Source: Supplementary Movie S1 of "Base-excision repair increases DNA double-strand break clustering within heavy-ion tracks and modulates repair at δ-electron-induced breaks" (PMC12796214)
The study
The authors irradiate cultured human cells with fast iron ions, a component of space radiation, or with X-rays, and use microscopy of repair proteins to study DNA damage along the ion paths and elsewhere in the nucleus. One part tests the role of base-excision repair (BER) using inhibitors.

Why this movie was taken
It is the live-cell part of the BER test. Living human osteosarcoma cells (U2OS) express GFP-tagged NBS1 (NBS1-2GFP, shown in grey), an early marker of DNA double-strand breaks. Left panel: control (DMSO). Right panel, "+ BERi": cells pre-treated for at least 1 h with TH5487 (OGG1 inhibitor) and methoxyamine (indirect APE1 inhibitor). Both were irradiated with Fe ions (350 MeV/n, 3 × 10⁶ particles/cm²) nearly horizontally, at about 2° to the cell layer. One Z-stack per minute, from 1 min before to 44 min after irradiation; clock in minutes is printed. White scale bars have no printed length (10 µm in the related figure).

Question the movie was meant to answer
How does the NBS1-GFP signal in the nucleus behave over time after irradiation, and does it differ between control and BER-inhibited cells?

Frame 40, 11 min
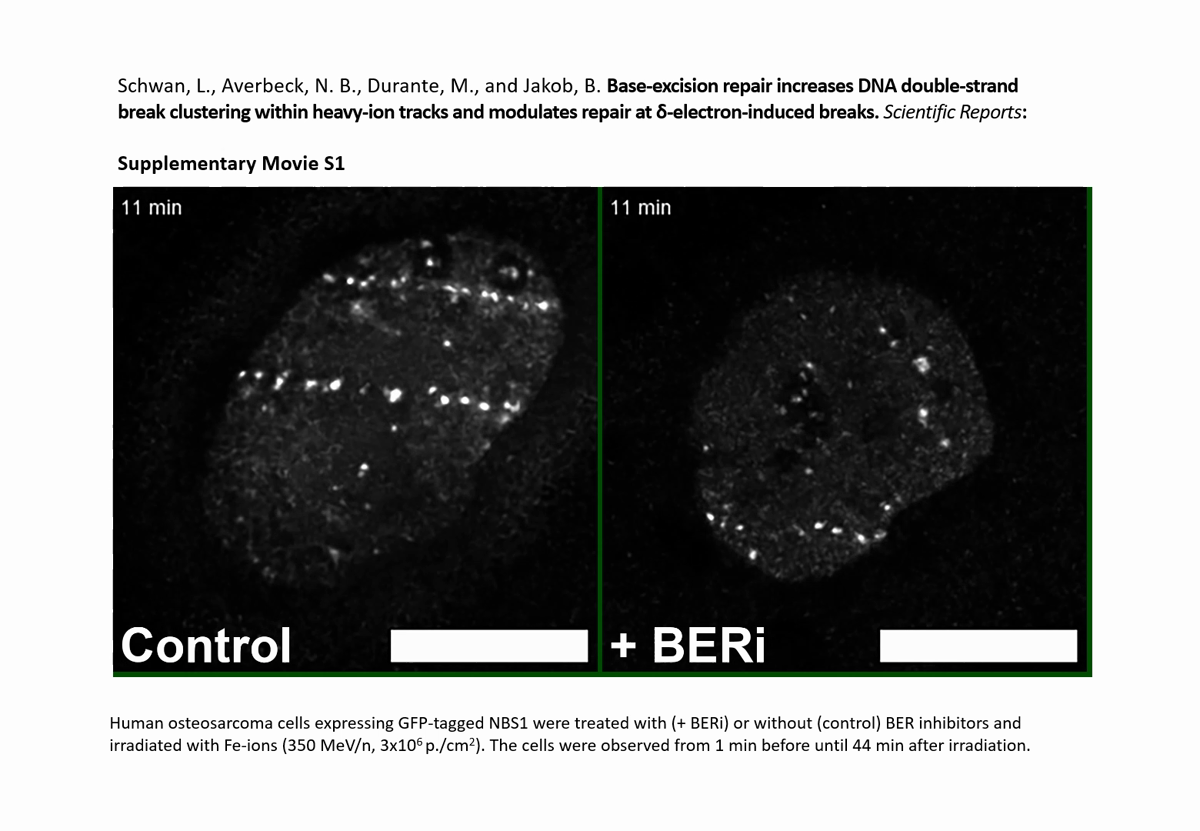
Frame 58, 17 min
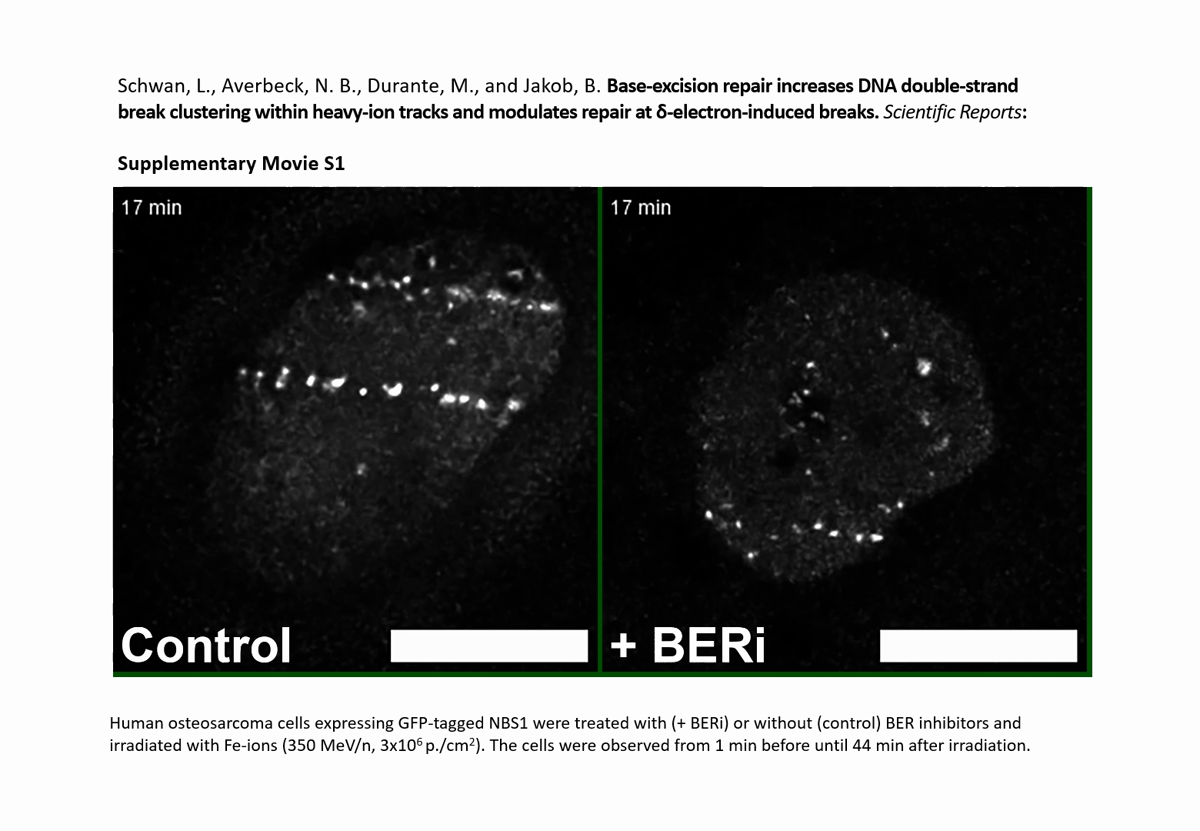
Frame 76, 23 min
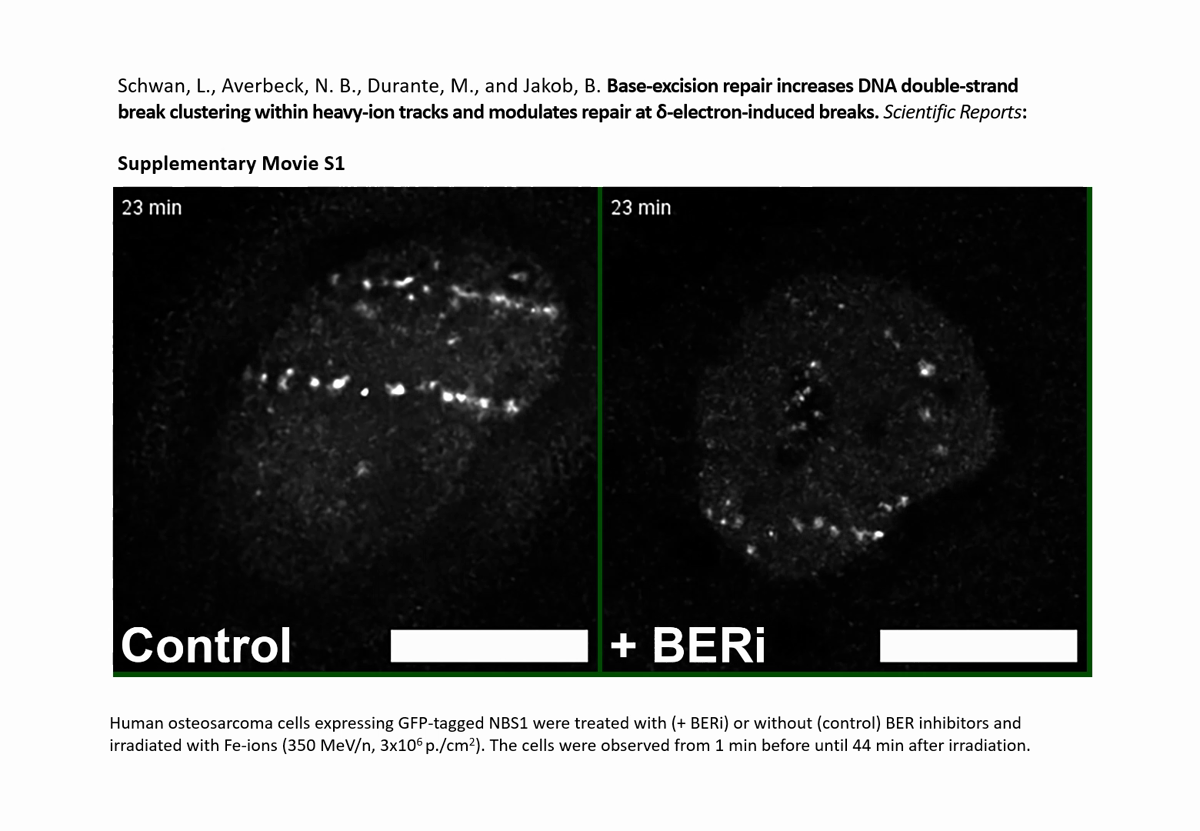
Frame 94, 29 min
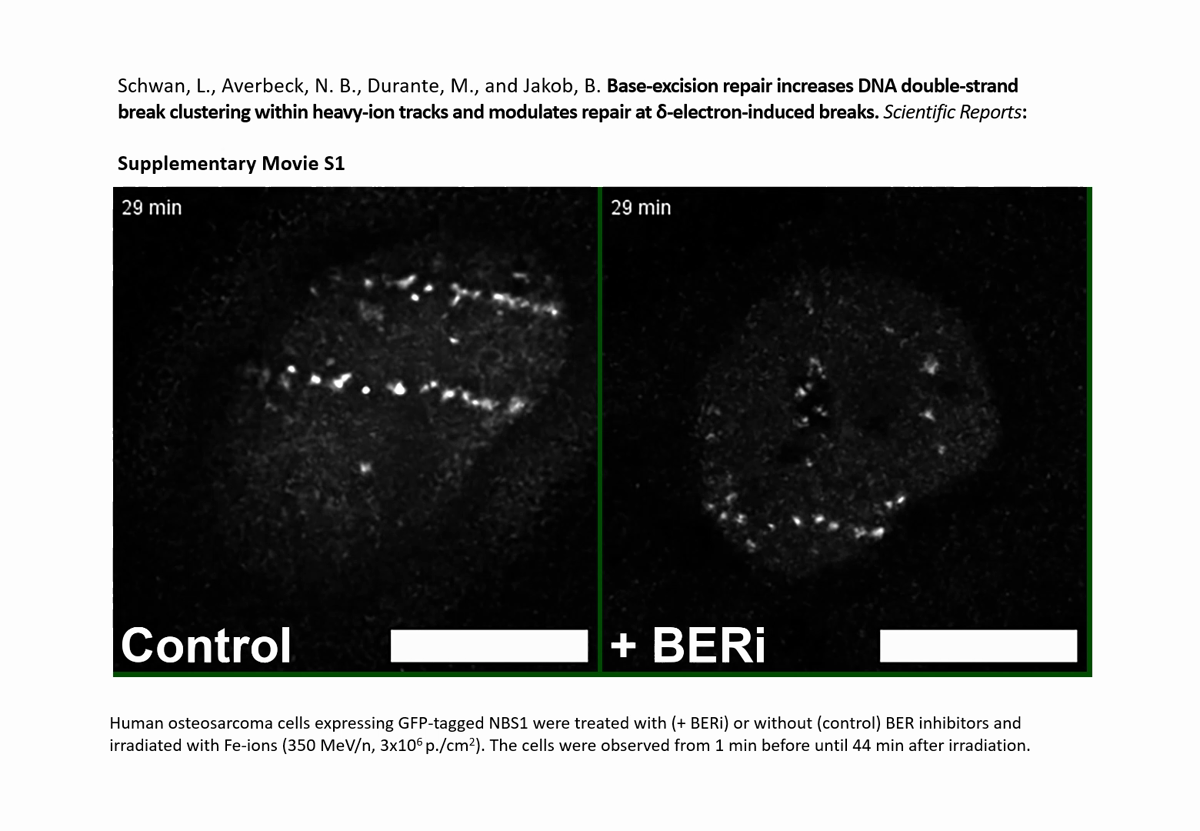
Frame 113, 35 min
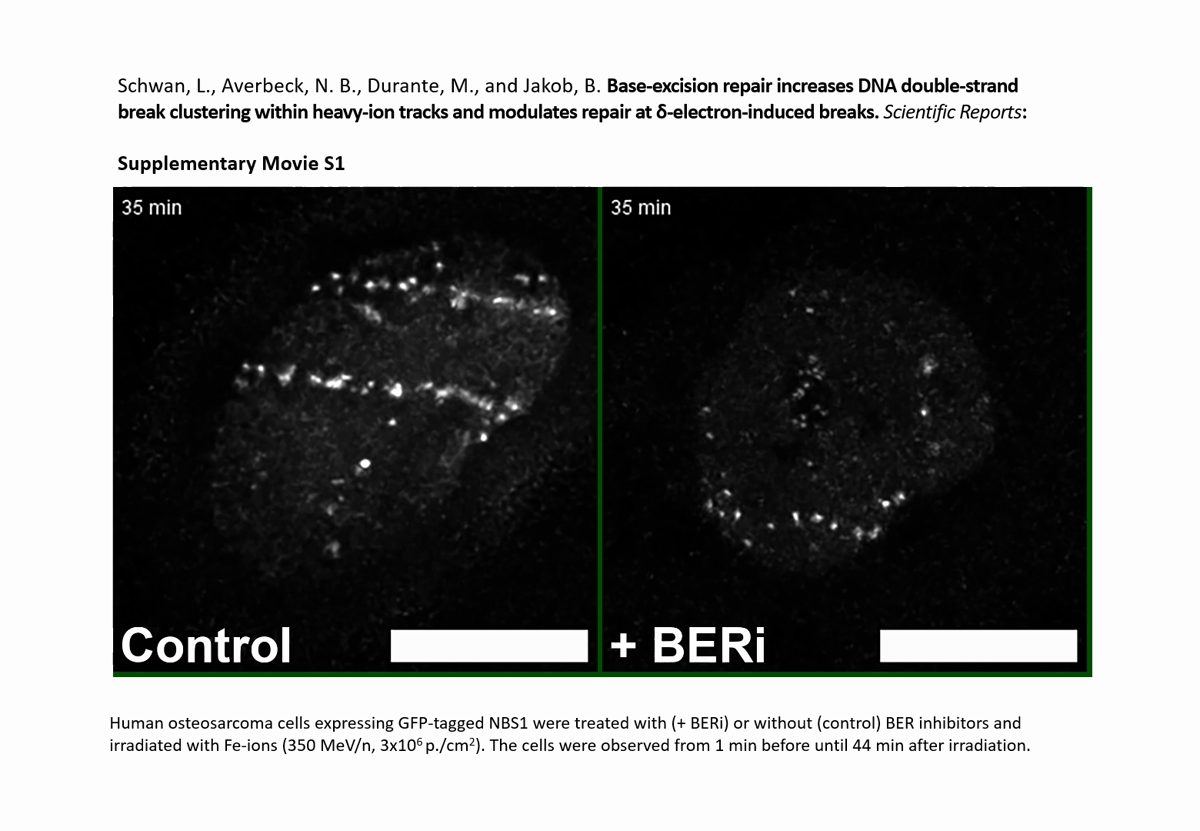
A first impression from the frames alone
NBS1 spots gather around an unhit, probable nucleolus while the track matures. Seen: before irradiation and in the first minutes, a few spots lie in or on this compartment. From about 10-17 min up to about 31 min, a set of small compact spots lines it. They stand out more although the rest of the nucleus is fading, and no track crosses the compartment. Established: NBS1 can bind treacle (TCOF1) and enter nucleoli to help silence rRNA transcription after DNA damage elsewhere. Inference: this could be a nucleolar response in trans to the track, or stress from the inhibitors. A small focal shift that sharpens spots already present is a strong alternative.

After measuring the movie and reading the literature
Repair-protein spots brighten where no track is seen
In one inhibitor-treated human cell crossed by an iron ion, small spots of the break-sensing protein NBS1 already present in one dark, probably nucleolar, compartment roughly doubled relative to the fading nucleus from about ten minutes after irradiation, although the visible ion track lay about 3.5 micrometres away; what causes this is untested.

First, what could not be tested: there is no second movie, nucleolar marker, full volume or unirradiated treated cell, and the control cell's compartments cannot be measured. The finding is one compartment of four, in one cell.

NBS1 marks broken DNA. It can also enter nucleoli by binding treacle and help to quiet ribosomal RNA synthesis when DNA breaks elsewhere. The question was whether that is visible in a nucleolus-like compartment that the visible iron track missed.

The relative brightening is real in the pixels. Before irradiation the compartment already holds about seven NBS1 spots. It stays near its starting level to 8 min, then climbs from 9-12 min: 1.6-fold for the whole compartment by 17-31 min, with the normalised level still high at 43 min. Early-picked spots gain about two-fold, while those elsewhere lose about 15%. The gain survives removing the apex and brightest spots. Same-size windows elsewhere stay near 1, although only five of them are independent.

Several measurements limit this. The raw compartment mean falls; it only falls less than the nucleoplasm. Thresholded spot signal does rise 1.6-fold, then drops after 31 min. Some other off-track places brighten too, one at the left edge by 2.8-fold and one just below the compartment by 1.7-fold. The three other dark compartments do not rise by 17-31 min. And 'gather' is too strong: existing spots brighten, mainly in the interior.

The cause is open. The delay behind the track fits the published route from breaks outside nucleoli, and the spot group does not follow the track direction. But that route is described as acting on all nucleoli, and only one of four dark compartments responds; the others may not be nucleoli. I put it at about 40%. Focus is the strongest rival, about 30%: the control drifts and jumps at 32 min, the treated nucleus's edge softens, and some spots narrow. Steady hole depth and no frame-to-frame link with sharpness argue against it, but cannot exclude slow tilt. Delta-electron breaks and drug stress remain possible.

Figs 1E and S2 show these spots, and the source passages I read do not discuss them. With 5-12 foci in this compartment against a reported 6.1 off-track foci per treated nucleus, their counting could matter.

Verdict: a confirmed relative change in one compartment with an untested cause; if biological, most likely a heavy-ion example of a known response.

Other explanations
1. Focal shift, tilt or rotation bringing spots into the slice, about 30%. For: control cell drifts and jumps at 32 min (frame correlation 0.90 to 0.77); BERi edge softens from 0.153 to 0.117; BERi frame correlation in the compartment also dips at 31-32 min; bright bodies change shape; some half-maximum spot areas shrink (36 to 25, 35 to 15 px) without brighter raw peaks in proportion, as sharpening would do, while another does not (35 to 42). Against: hole depth steady (0.60-0.68); no frame-to-frame link with sharpness (rho 0.01), which cannot exclude slow tilt. 
2. Delta-electron breaks in or beside the compartment, about 15%. For: apex spot rises from 1409 to 3209 to 5140, starting 4-8 min; new gains just below and at the left edge. Against: rise remains without the apex (1.49x). 
3. Inhibitor or imaging stress, about 12%. For: no unirradiated treated cell. Against: basal spots in the control too; flat to 8 min after at least 1 h of drug. 
4. Bleaching and contrast only, about 3%. For: raw compartment mean falls. Against: raw thresholded excess rises 1.6x. If nucleoplasmic loss is partly recruitment, the two-fold figure is too high.

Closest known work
Nearest opened: PMC4737151 (passages), review: breaks outside nucleoli cause rapid ATM- and treacle-dependent NBS1 accumulation in nucleoli. Same: NBS1, minutes, damage elsewhere. Left as new: only the setting (one iron track, BER inhibitors, pre-existing spots). 
PMC9133508 (opened): focal NBS1 accumulation after laser damage; response in all nucleoli, unlike 1 of 4 here. 
PMC4962910 (Larsen 2014, original): not available. 
PMC6803363 (opened): carbon-ion microbeam, no pan-nuclear rRNA silencing; it reads transcription, not NBS1. 
PMC6989695 (opened): same U2OS NBS1-GFP beamline assay and BER inhibitors, off-track foci delayed about 1.5 min on average and about 5 min in 40% of isolated breaks; no nucleolar passage returned. 
PMC6949271 (opened): NBS1, ATM and ATR after rDNA breaks and IR. 
PMC6076271 (opened): NBS1 in treacle-enriched compartments. 
PMC10259794 (opened, no match for nucleoli). PMC3582506: search result only.

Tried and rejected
- Contrast or bleaching alone: rejected on thresholded excess, though the raw mean falls. 
- Late-picked spots: selection bias, so repeated with early-picked foci and whole-compartment means. 
- 188 null windows: overlapping; only five independent. 
- One-spot effect: rejected, 1.45x without apex and brightest. 
- Other dark compartments as replicates: 0 of 3 rise by 17-31 min. 
- Compartment as the only gaining off-track place: rejected. 
- Control-cell comparison: not usable. 
- Focus: not settled by a single slice.

